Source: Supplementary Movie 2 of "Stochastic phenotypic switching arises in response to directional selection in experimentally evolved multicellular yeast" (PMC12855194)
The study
The authors work with budding yeast (Saccharomyces cerevisiae, diploid Y55 background) that grows as multicellular clusters, either after laboratory selection for fast settling or after engineered changes in ACE2, a gene that regulates separation of mother and daughter cells after budding. They examine growth and particle size within cultures of a single genotype.

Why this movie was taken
It follows one large multicellular cluster of the constructed ace2Δ knockout strain (ACE2 replaced by kanMX in Y55). A culture grown 24 h in YPD was transferred into a flow cell pre-filled with YPD and clamped at both ends. Single panel, 10x objective; no fluorescent marker is described. Images were taken every 3 min over 26 h; this clip covers part of that recording. The printed clock (h:min:s) runs from 12:30:00 to 19:17:24, and the file contains many repeated frames. No scale bar is visible in the first and last frames.

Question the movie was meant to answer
What happens to a single ace2Δ knockout cluster, and to the cells in it, over these hours of growth?

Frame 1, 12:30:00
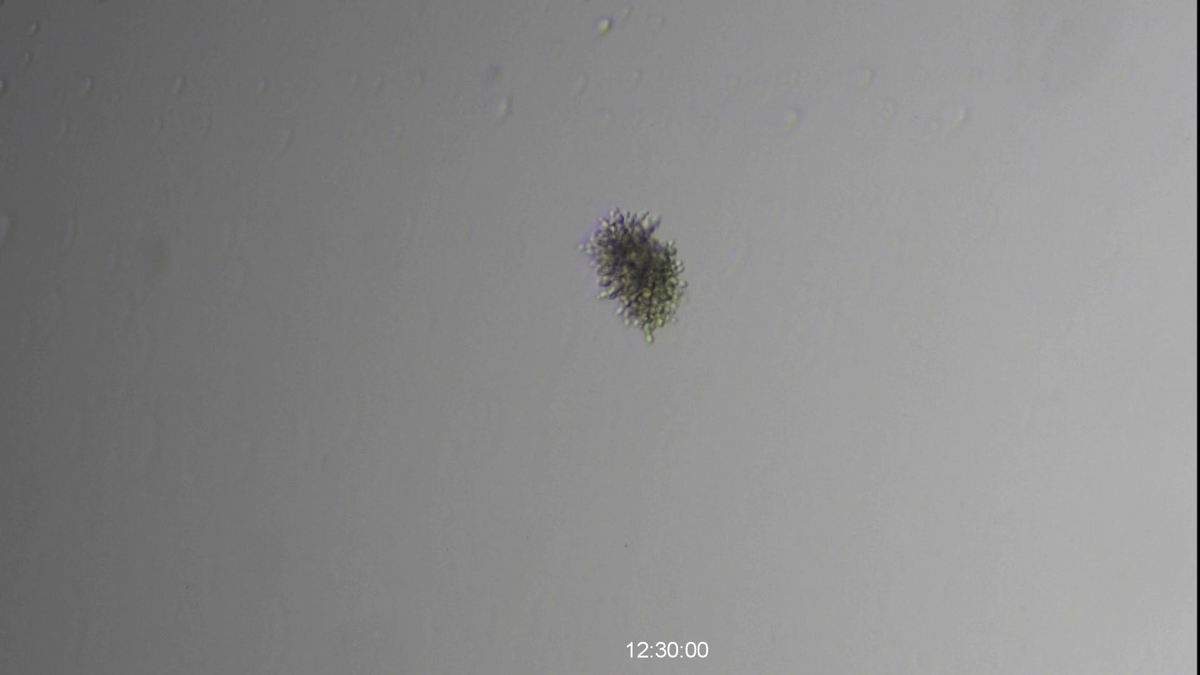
This is a clonal cluster of budding yeast held together by unfinished mother-daughter separation. Normally, the transcription factor Ace2 accumulates in the daughter nucleus at the end of mitosis and switches on septum-degrading enzymes, including the chitinase Cts1 and several glucanases, which free the daughter. Without ACE2, nuclear division and cytokinesis still proceed but the wall at the bud neck persists, so each bud stays tethered to its mother and lineages become branching chains. In related snowflake yeast, growth crowds these branches until accumulated strain snaps a wall connection and releases a piece that is itself a viable cluster. The movie tests whether this cluster keeps enlarging, breaks apart or sheds cells, and whether its cells keep dividing, in a clamped chamber where the YPD is not renewed.

At present the cluster is intact and already large, probably hundreds of cells. Short chains of oval cells radiate from its edge, as expected from budding without separation, while the interior is opaque because many cells overlap in depth. A shallow cleft on one side suggests two lobes, perhaps major branches and a possible weak point. No detached fragments lie nearby. A single frame cannot show whether cells are dividing, and cells in the core may be nutrient-limited.

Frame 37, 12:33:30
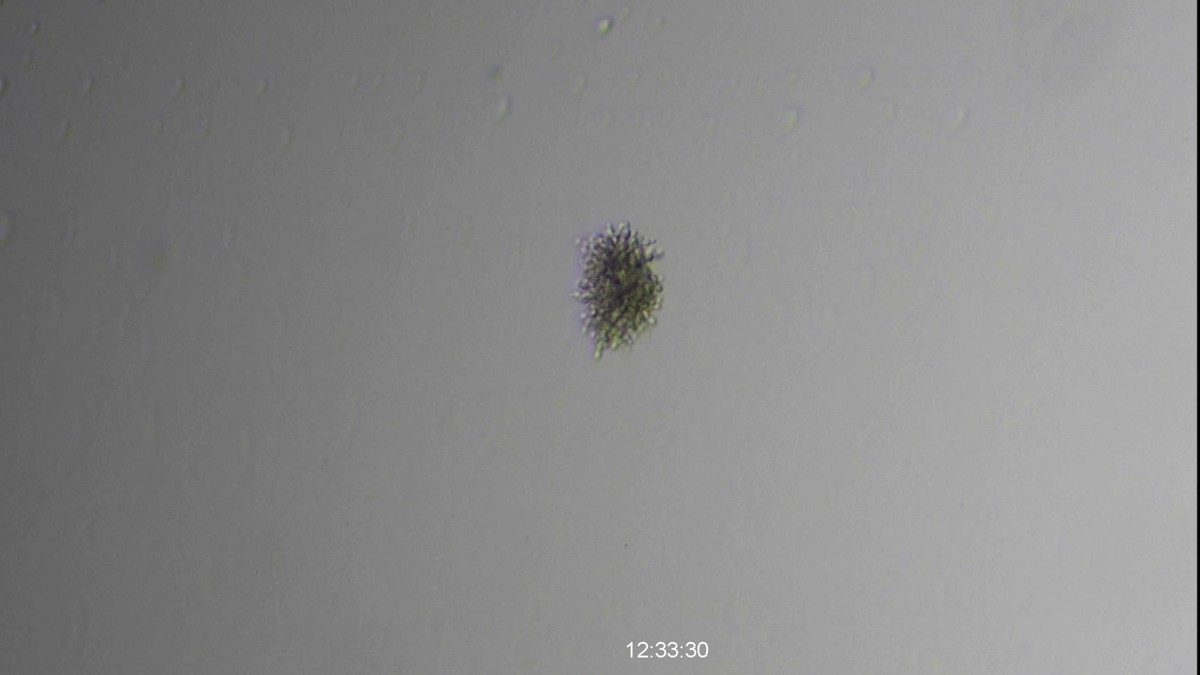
The cluster has drifted and turned as a single body, which shows that its cell-wall links are holding the branches together mechanically. Yeast have no motility, and the marks on the chamber stay put while the cluster moves, so residual fluid motion or settling on the chamber floor probably rolled it. A protruding chain at one end, probably the same one as before, has swung round with the rest, and no cell or branch is seen to come away.

Growth cannot explain the new outline: budding yeast in rich medium typically need about 90 minutes to double, so three and a half minutes would add very little. The cluster is about as large as before. The cleft now looks much shallower, so the two-lobed shape I noted earlier depended at least partly on viewing angle and is weak evidence for a breaking point. Later changes in projected area will therefore need to be separated from rotation before they count as growth.

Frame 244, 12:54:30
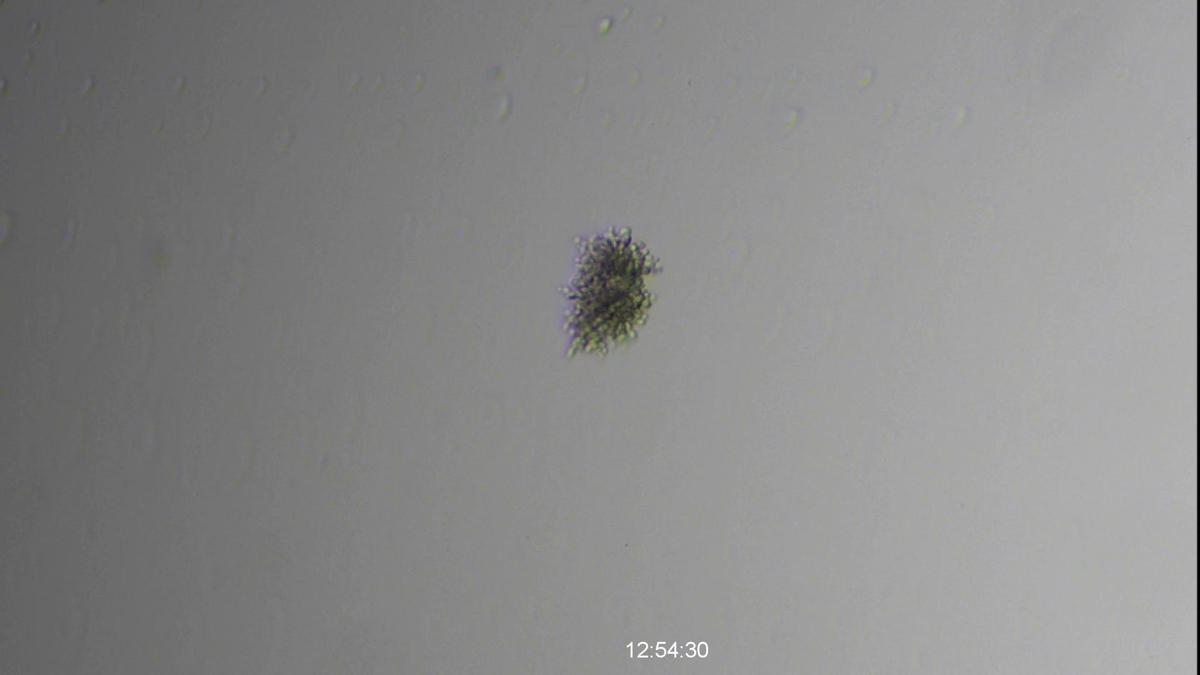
The cluster continues to behave as one tethered body, slowly turning and creeping a little sideways over 21 minutes while its branches keep roughly the same arrangement. Short chains on both flanks and at one end can be followed through the turn, so the persistent bud-neck walls are still carrying the load. No cell or fragment is seen to leave.

Toward the end, a paler patch opens between two denser groups of branches, and the flank beside it becomes slightly indented. The cluster is probably tilting so that light passes through a gap between major branches. Loosening of a connection is possible, but there is no lasting separation yet to support it.

The cells are probably growing. The outline is about 4% larger in area, which rotation could explain, but the cluster also blocks about 6% more light in total, and that measure rises gradually through the interval and depends less on viewing angle. At that pace cell material would double in roughly four hours, slower than the 90 minutes typical of rich medium, as expected if YPD in the closed chamber is already partly used. Single buds cannot be followed in this crowded outline.

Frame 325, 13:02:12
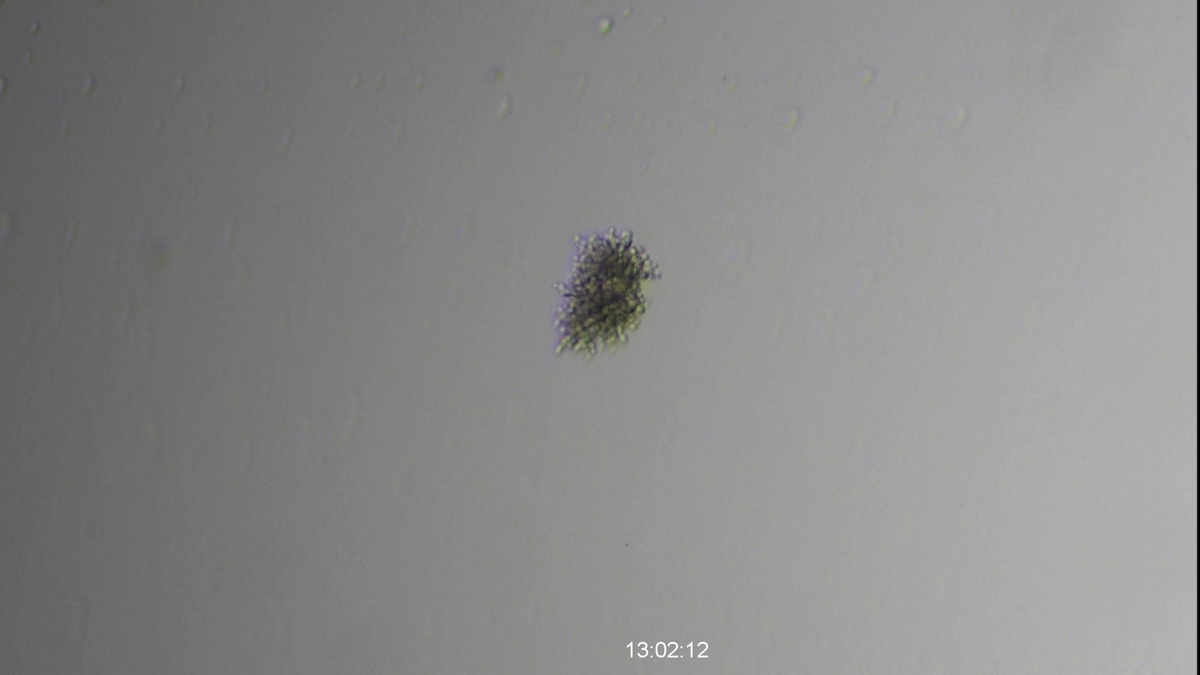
The cluster is still turning as one tethered body, now only by a few degrees over about eight minutes. The chains on opposite flanks move in opposite directions, one up and one down, while the far end swings sideways. That is the pattern of a nearly rigid object rotating, so the uncut bud-neck walls still transmit force across the whole cluster. The motion is slow and probably reflects residual flow or settling against the chamber floor.

The paler patch between the denser branch groups persists, but sits more centrally and has not opened into a cleft reaching the edge. This favours a gap between branches seen from a changing angle over a connection coming loose. No cell or fragment is seen to leave.

The cluster covers and blocks light over about 2% more than eight minutes ago. That is too small to trust alone, but it continues the earlier gradual rise, so its cells are probably still adding material while individual buds remain unresolved.

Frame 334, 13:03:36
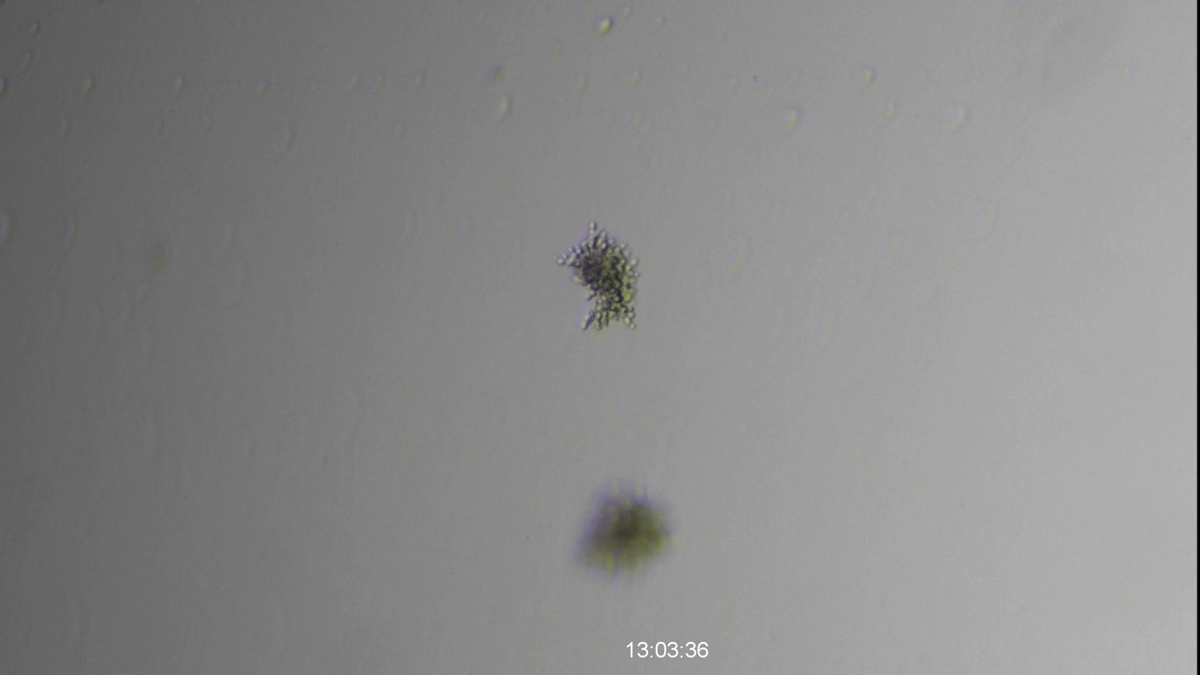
The cluster has most likely fractured into two multicellular pieces, an abrupt step after half an hour of turning as one body. One piece stays near the original place with about 57% of the former projected area, with a deep concavity on one flank that may include the break face. The other lies nearly two former cluster lengths away, blurred because it sits at another depth.

The balance of cell material supports fracture. The piece in place blocks about 44% of the light the intact cluster did and the blurred piece about 58%, so together they account for the parent to within a few percent. An unrelated cluster drifting in would not readily explain both that match and the sudden loss from the original.

Since ace2Δ cells tether as a tree, breaking even one bud-neck wall frees everything beyond it, and a nearly even split points to a link close to the centre. In other snowflake yeast, tension from crowded growth exceeds the strength of a cell-cell link (PMC4309424), and the cluster was probably still growing; fluid forces may also have triggered the break or carried the piece off. My preference for a viewing-angle gap over a loosening connection now looks less secure. Each piece could found a new cluster, but regrowth is not yet shown.

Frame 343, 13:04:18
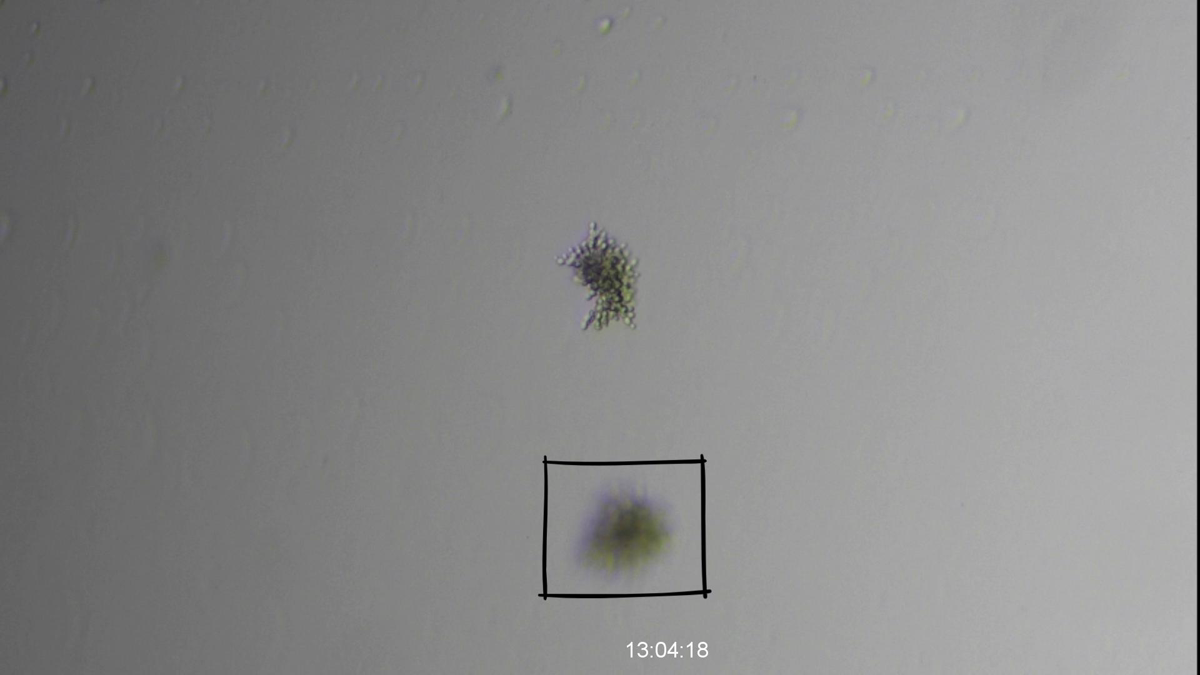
Neither piece of the cluster visibly changes. Every chain on the in-focus piece and the blur of the other are identical, so this is almost certainly the same exposure held while the authors drew a box around the out-of-focus piece. With images taken only every 3 min, the stillness says nothing about whether the pieces have stopped moving or their cells are still budding.

The box shows that the authors want attention on this piece, which fits my reading that it is a branch broken from the parent, though it does not prove its origin. The same sampling limits what "abrupt" can mean: the bud-neck link probably failed, and the pieces moved apart, somewhere in the roughly 3 min between exposures, so the order of breakage and transport, and the force responsible, went unrecorded.

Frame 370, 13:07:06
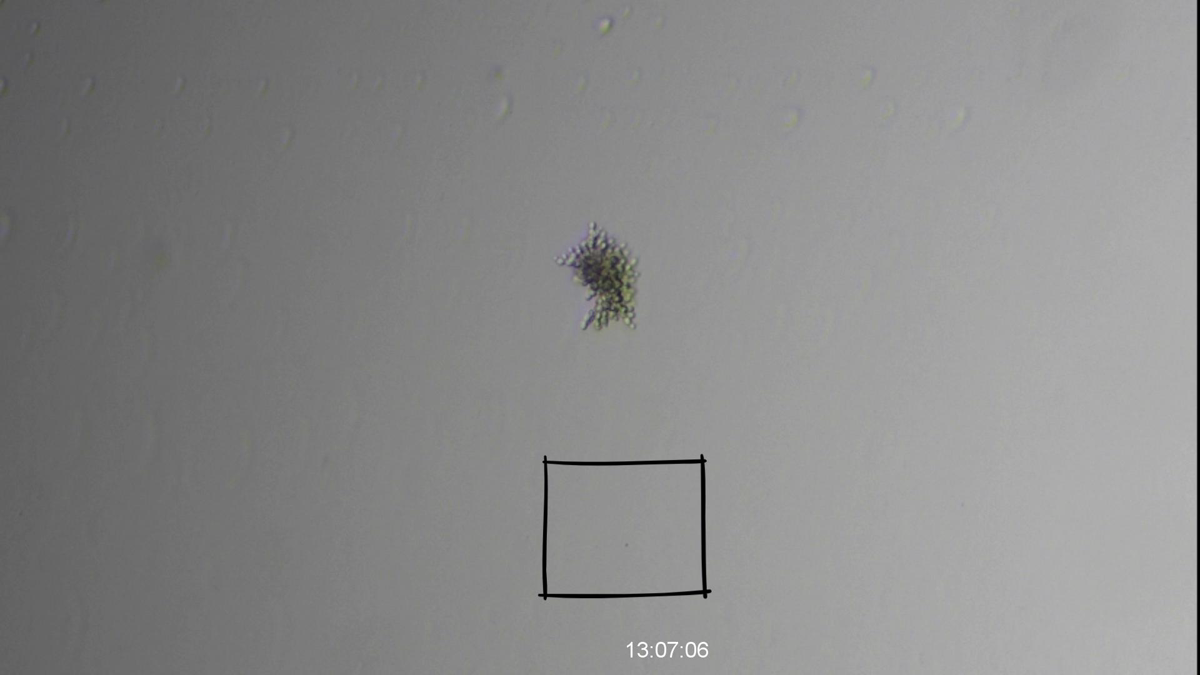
The freed branch has left the view, while the piece that stayed behind has not moved. The out-of-focus piece vanishes between two successive exposures, so within about 3 min it drifted out of the field or far out of focus. Dissolving into single cells is unlikely, because no scatter of cells is left where it lay. Yeast cannot swim, so residual flow probably carried off a piece suspended at another depth, while the remaining piece sits in slower fluid or touches the chamber floor.

The remaining piece keeps the same chains, the same concave flank and the same reduced area in this new exposure. A lasting loss of cells supports fracture over a passing view during rotation, although the drifter's brief visit still leaves its origin inferred. Its surviving bud-neck walls hold the rest together. No budding is resolvable in so short a time, and the regrowth of the departed piece can no longer be followed.

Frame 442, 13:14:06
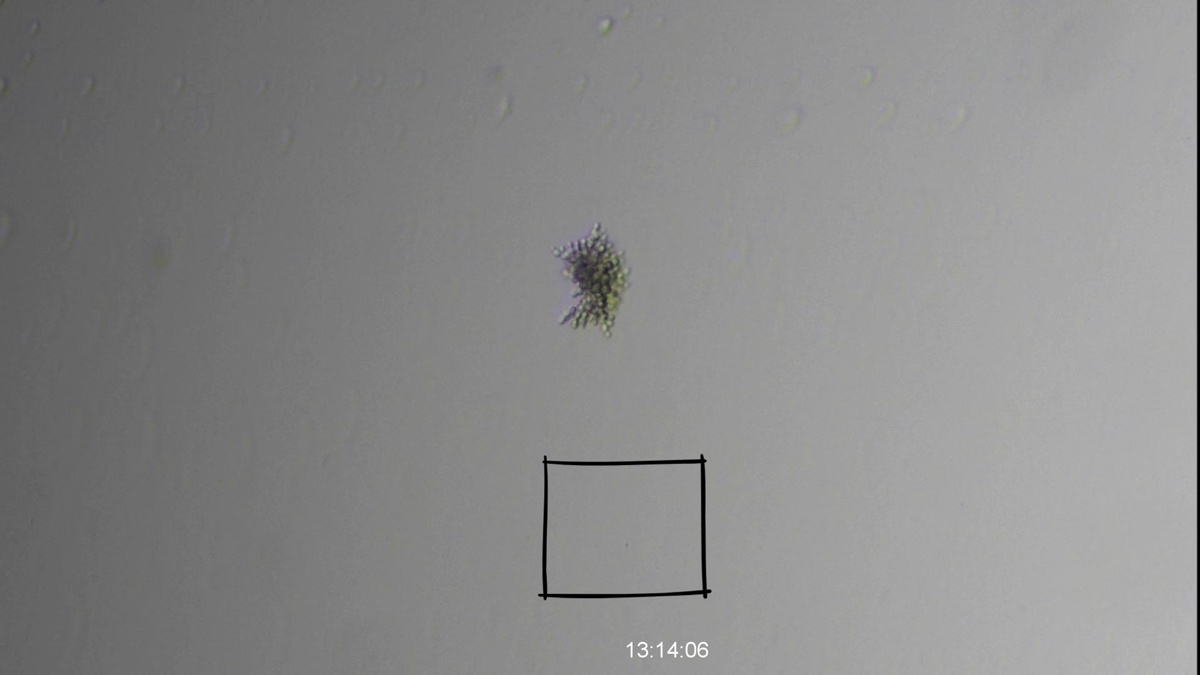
The remaining piece is turning again as one tethered body. Over seven minutes it rotates gradually by roughly 10 to 20 degrees, mostly in the image plane. The chain on its concave flank rises while the branches at the far end swing sideways, yet each chain keeps its place relative to its neighbours, so the bud-neck walls that survived the break still carry load across the piece. It is therefore not firmly stuck to the chamber floor, which I had offered as one reason it stayed put; weak residual flow probably turns it.

The concavity rotates with the cells and persists, and projected area stays about the same. Mainly in-plane turning should not hide much area, so this modestly supports a real loss of cells. No further cells or fragments are seen to leave. Any strain relieved by losing a branch remains a guess, and seven minutes is too short to show new buds filling the gap.

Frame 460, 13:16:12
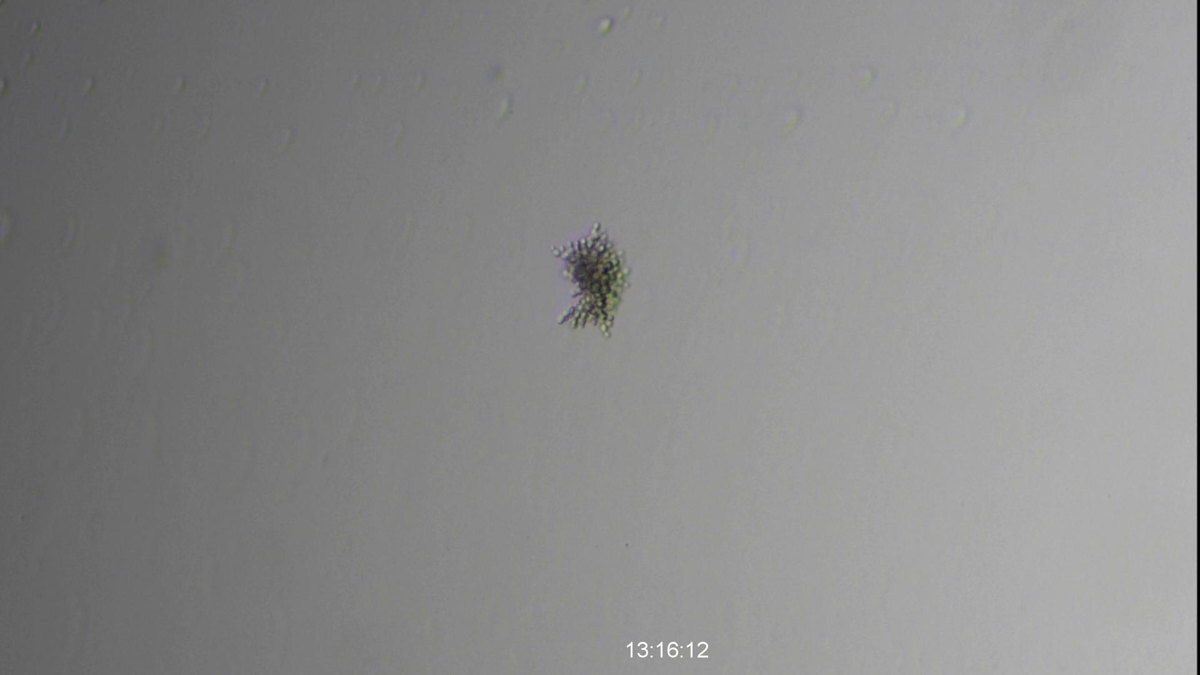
The remaining piece of the cluster has not visibly changed: its chains, concave flank and projected area match those of two minutes ago, and the turning I described has slowed to almost nothing. Pauses between turns fit a body moved passively by fitful residual flow, though with one exposure every 3 min this interval holds about one new image, so a brief stillness is weak evidence that the piece has settled.

No cell or fragment leaves, and the authors' box is gone with no cells where the drifter lay, so the departed branch has neither returned nor left stragglers there. The surviving bud-neck walls show no further failure. Two minutes is only a few percent of a typical YPD cell cycle, so the lack of visible new buds says nothing about arrest. The unchanged piece does give a useful baseline for judging whether its cells later fill the concavity.

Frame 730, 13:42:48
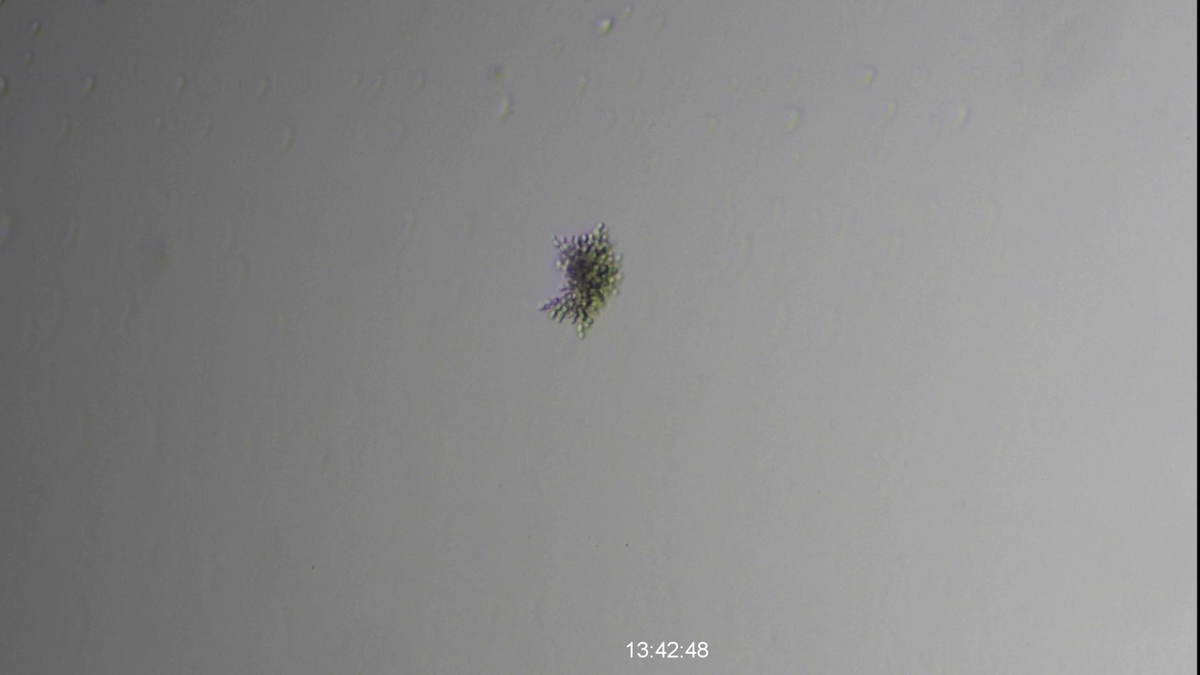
The remaining piece resumes its slow turn as one tethered body, so the stillness I noted last was only a pause. Its tips swing together by about 15 degrees over 27 minutes, mostly in the first half. Both chains bordering the concavity, the tip opposite and the cells at the far end keep their spacing, as expected if the surviving bud-neck walls remain intact. No further piece is seen to leave, so the break has not set off a visible cascade.

The piece is also growing, slowly. It blocks about 8% more light than at 13:16 and covers about 4% more area, with end-to-end span up about 3%. The small outermost cell at the far end appears slightly larger, as a daughter would while still tethered to its mother. The chain below the concavity stands out more, but its reach from the centre is unchanged, so there rotation is the better explanation.

At this pace cell material would double in about four hours, much slower than a 90-minute cycle but similar to the rate before the break. Losing more than half the cluster therefore neither stopped growth nor obviously released it from a brake. The concavity remains open some 40 minutes after the fracture.

